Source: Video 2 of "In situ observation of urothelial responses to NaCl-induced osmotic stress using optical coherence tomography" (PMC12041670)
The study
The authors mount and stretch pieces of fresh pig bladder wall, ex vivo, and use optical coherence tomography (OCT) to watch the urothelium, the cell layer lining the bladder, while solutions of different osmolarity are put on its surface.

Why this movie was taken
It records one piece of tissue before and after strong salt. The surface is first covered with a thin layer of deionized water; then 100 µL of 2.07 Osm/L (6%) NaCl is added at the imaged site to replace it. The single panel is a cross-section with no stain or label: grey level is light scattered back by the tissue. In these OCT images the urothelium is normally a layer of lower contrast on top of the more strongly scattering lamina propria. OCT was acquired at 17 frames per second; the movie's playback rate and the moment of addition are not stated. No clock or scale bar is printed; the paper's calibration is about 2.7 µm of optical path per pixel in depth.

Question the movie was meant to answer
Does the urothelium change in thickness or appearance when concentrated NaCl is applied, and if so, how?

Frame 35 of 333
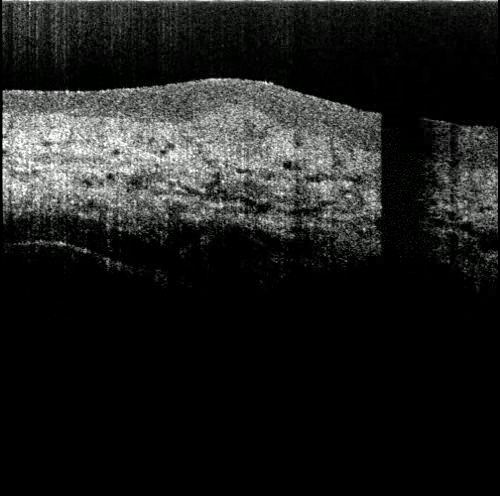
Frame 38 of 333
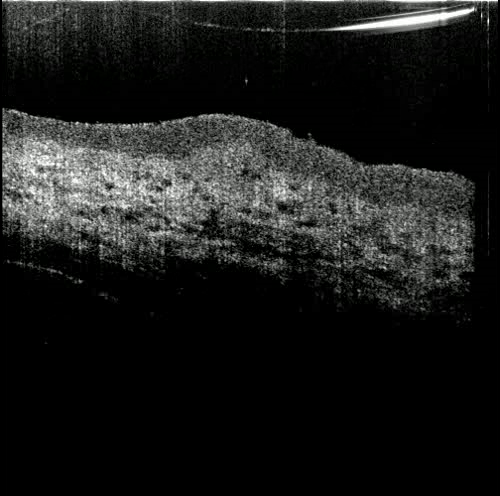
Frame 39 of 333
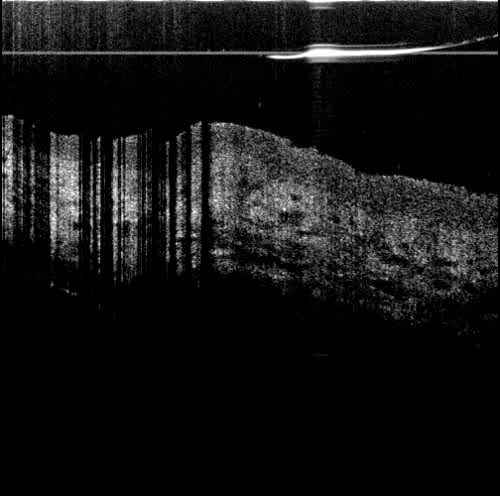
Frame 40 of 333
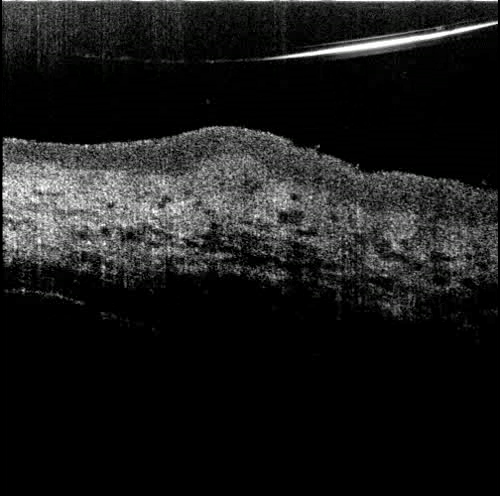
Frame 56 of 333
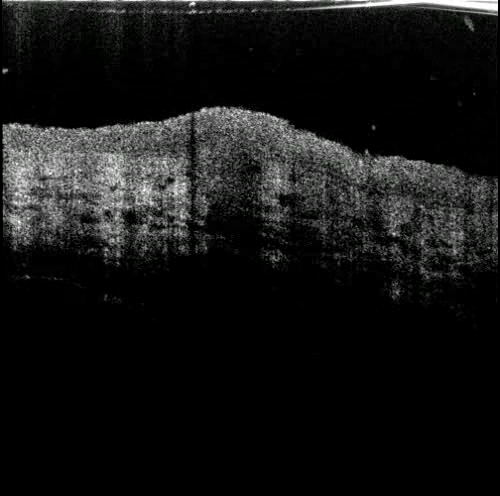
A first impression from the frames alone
Epithelial speckle flicker fades as the layer brightens and does not return. Frames, as recorded in the notes made from consecutive frames: epithelial speckle flickers before salt, is about as steady as the collagen's by 119 and remains so to the end. Inference: movement inside cells slows or stops within the recording, through cytoplasmic crowding, ATP loss or death. If flicker falls before brightness peaks, the arrest would be an early step and not just static scatter hiding motion. The contact sheets cannot settle that order.

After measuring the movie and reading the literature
Strong salt stills flickering bladder-lining cells
In one piece of pig bladder, the lining shimmers from frame to frame while the tissue beneath is still; after 6% salt the shimmer drops everywhere measured as the layer brightens and does not return, perhaps because the dehydrated cell contents become crowded, though extra motionless scattering could hide much of it.

What could not be tested comes first: there is one salt movie, no rinse, no viability or ATP reporter, and no raw OCT data. The one test of order that could be run went against an early arrest: flicker reaches its halfway point before brightness in 7 of 16 bands, after it in 7, with 2 ties.

What is seen is clear. Before salt the bladder lining changes its speckle from frame to frame while the lamina propria stays fixed, in 18 of 18 bands across the field (0.66-0.81 against 0.98-1.00). Regions of equal brightness differ just as much (0.78 against 0.98), so noise does not explain it. Salt arrives at frames 35-38. Correlation dips during fast shrinkage, then climbs. Late in the movie it is higher in 18 of 18 bands, and so is brightness; it does not fall back.

The claim that the lining becomes as steady as collagen must be narrowed. It holds within 0.03 in 12 of 18 bands; 6 keep residual flicker, mostly between x=90 and 190. Part of the convergence also comes from a dimmer, less steady lamina propria. Synthetic flicker added to late frames is readily detected, so the measurement is not blind.

Video 1 is the control. Under deionised water alone, flicker confined to the urothelium persists and strengthens (0.94 to 0.74). Time and a liquid layer do not still it.

The likeliest cause is water loss: organelles moving in swollen cells become crowded, slow and more strongly scattering. The paper infers packing from brightness and its H&E and SEM show damage at this dose after ten minutes, but it measures no motion. Hyperosmotic NaCl slows protein diffusion in cultured cells. Slowing is still not proven. The display behaves roughly logarithmically, and on such a scale added motionless scatter alone would hide nearly all of the flicker. Crowding, death and energy loss cannot be separated; motion in excised tissue may be mostly Brownian.

The nearest paper, from the same group, described urothelial intracellular motion after water absorption. Its loss under salt was not found in ten searches. That makes this a new case of a known kind, in one tissue, of moderate interest. Raw complex OCT data, graded salt and an isotonic rinse would settle it.

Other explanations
1. Static-scatter dilution, motion unchanged (about 35% as sole cause). For: close to prediction under a log display. Against: the prediction is not uniform, some bands sit below it (mid about 0) and residual bands above; the LP reference is imperfect. Injected flicker of 0.02 would be seen, but dilution predicts values at or below that, so this test does not exclude it.
2. Death, lysis or ATP loss: not separable from crowding, may contribute (25%, overlapping). For: H&E and SEM damage after 10 min at 2.07 Osm/L. Against as first cause: excised-tissue motion may be mostly Brownian.
3. Noise, low signal or compression (<3%): checks.
4. Bulk motion, focus or liquid depth (<3%): pre-salt drift is about 0.01 px/frame; Video 1 gains liquid without losing flicker. The dip at frames 43-50 may be rapid shrinkage rather than faster motion.
5. LP becoming noisier, so convergence is only apparent: true in part, but urothelial correlation itself rose in 18 of 18 bands.

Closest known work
Nearest: PMC8363479 (opened): same group, fresh porcine urothelium; OCT speckle variation from intracellular motion, mainly urothelial, decorrelation mostly 1-30 ms, seen after water absorption and under a thin water layer; possibly Brownian. Same: our pre-salt state and Video 1. Left as new: its loss after strong NaCl, in one movie; the passages read give no salt test, and the 'NaCl'/'osm' search hit only references.
PMC10363123 (opened): NaCl hyperosmotic stress in N2a cells raises crowding, eGFP diffusion up to fivefold lower, lifetime change reversible on washout. Same: proposed mechanism. Differs: cultured cells, a small protein, no OCT.
PMC11223688 (abstract only): intracellular motility by OCT in mammary spheroids; no osmotic challenge in the abstract seen.
PMC6960418 (motility suppression in mammary organoids), cited by PMC8363479; not opened.

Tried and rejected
Flicker falling before brightness: not supported (7 first, 7 later, 2 ties). Full convergence on LP: narrowed to 12 of 18 bands. Low signal, frozen codec blocks, drift: rejected. First Video 1 measurement discarded for failed surface tracing, redone; a check's early right-region values likewise, redone. Injection test proves sensitivity, not cause. No times in seconds: playback rate unknown. Reversal: no rinse in the movie.

